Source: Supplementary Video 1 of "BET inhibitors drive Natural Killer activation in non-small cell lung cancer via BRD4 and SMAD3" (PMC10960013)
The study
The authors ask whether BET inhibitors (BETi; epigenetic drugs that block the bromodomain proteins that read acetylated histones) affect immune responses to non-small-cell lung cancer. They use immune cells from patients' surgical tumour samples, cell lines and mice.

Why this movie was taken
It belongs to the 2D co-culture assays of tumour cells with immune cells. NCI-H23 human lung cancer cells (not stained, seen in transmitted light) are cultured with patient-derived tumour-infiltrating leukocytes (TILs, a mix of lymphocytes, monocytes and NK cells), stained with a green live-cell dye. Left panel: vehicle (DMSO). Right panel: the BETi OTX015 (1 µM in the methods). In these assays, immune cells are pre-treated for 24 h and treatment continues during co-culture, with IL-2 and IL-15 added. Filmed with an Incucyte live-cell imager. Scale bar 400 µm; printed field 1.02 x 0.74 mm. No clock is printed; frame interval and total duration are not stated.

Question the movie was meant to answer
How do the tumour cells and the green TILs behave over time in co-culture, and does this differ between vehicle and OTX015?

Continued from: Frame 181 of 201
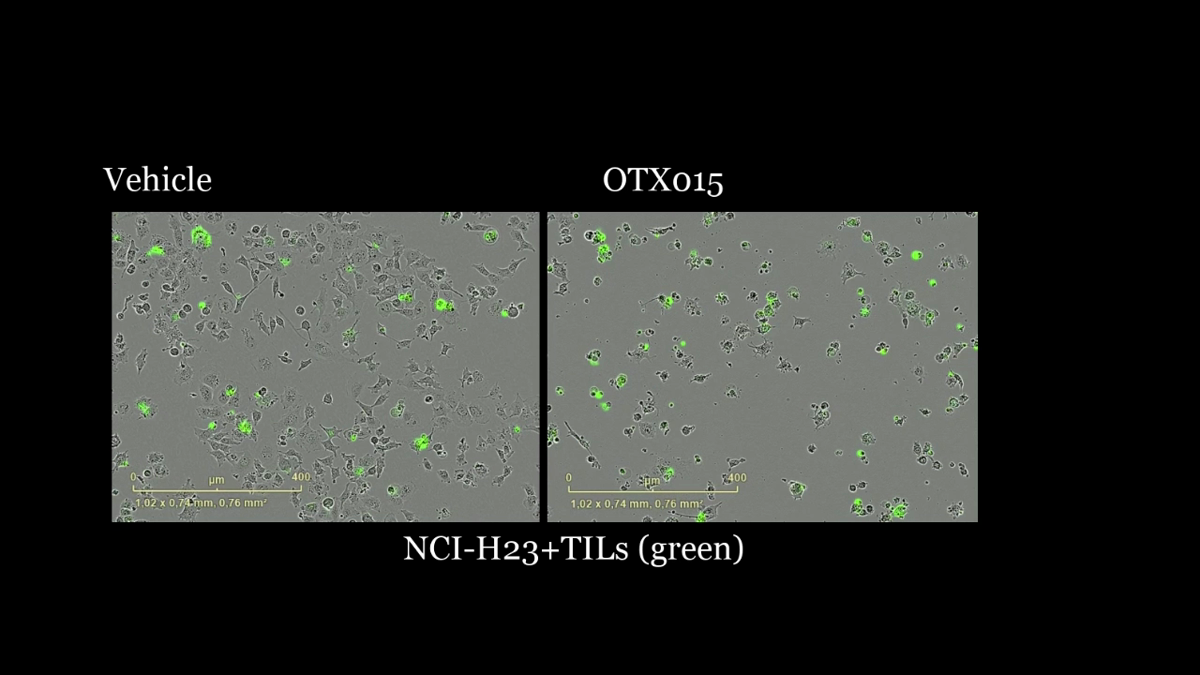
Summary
NCI-H23 cells attach, spread, crawl and divide while TILs sample them through shifting contacts. At frame 1 both wells are about one-quarter covered by cells, with roughly twice as many free small dark bodies under OTX015. Vehicle cover then rises steadily, to about 30% at frame 51, 35% at frame 91 and 48% at frame 181. Several divisions can be followed there: two at frames 41–61, others around frames 101, 151 and 171, some beside TILs.

OTX015 cover never exceeds about 28% and ends near 25%, while about half of its free small bodies disappear or join clusters. Its cells still extend processes and one probably divides (frame 141), so motility and cycling are not abolished. Death-like changes occur in both wells: from frame 21 a vehicle cell swells and an OTX015 cell blebs, neither touching a labelled TIL. One OTX015 cell under a TIL rounds (frames 121–141), balloons (161) and shrinks to a dye-filled remnant (171–181).

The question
The movie answers partly. The wells clearly diverge, mainly because vehicle tumour cells expand while OTX015-treated cells do not. TILs move between targets or stay on them in both. Labelled bodies roughly double under OTX015 (about 23 to 48) and rise less with vehicle (25 to 31), but the increase is mostly dim label, some of it on stationary, dead-looking bodies, so it is not evidence for more TILs.

This fits better tumour control with OTX015. It does not prove enhanced killing, because BETi can directly stop this line: H23 cells are sensitive to the BETi JQ1 at about 0.3 µM over 72 h [PMC7955060]. In blood NK cells, JQ1 or BRD4 loss even reduced killing [PMC7953504]. The companion movie of NCI-H1299 with NK92 cells shows a similar divergence over 2 days, also without a tumour-only well. Tumour cells alone with and without drug, a death marker and replicate wells would be needed. Without a clock, rates here are unknown.

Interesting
1. Tumour cells often survive TIL contact and re-spread after rounding (frames 81, 121, 131). This could mean weak recognition, sublethal hits that are repaired, or mitosis misread as injury. I am confident of persistence but not of its cause. Calcium and caspase reporters with a chromatin label, imaged at short intervals and with MHC-I blockade, would separate these.

2. Label does not stay confined to TILs. A swollen vehicle cell, unlabelled at frame 1, and several blistered OTX015 bodies brighten in place over many images. Dim label spreads over about 4% of OTX015 cell area at frame 11 and 18% at frame 181, but stays near 5% with vehicle. Dye released by dying TILs, trogocytosis or phagocytosis, or autofluorescence could explain it. The brightening is fairly certain, its source is not. Unstained TILs, CD45 staining and a viability dye would tell.

3. OTX015-treated tumour cells stay compact and spiny even where no labelled TIL is visible, suggesting a direct effect on growth or adhesion. Confidence is moderate, because poorly stained TILs may be present. TIL-free cultures, EdU incorporation, focal-adhesion staining, and pre-treating only one partner before washout would test this.

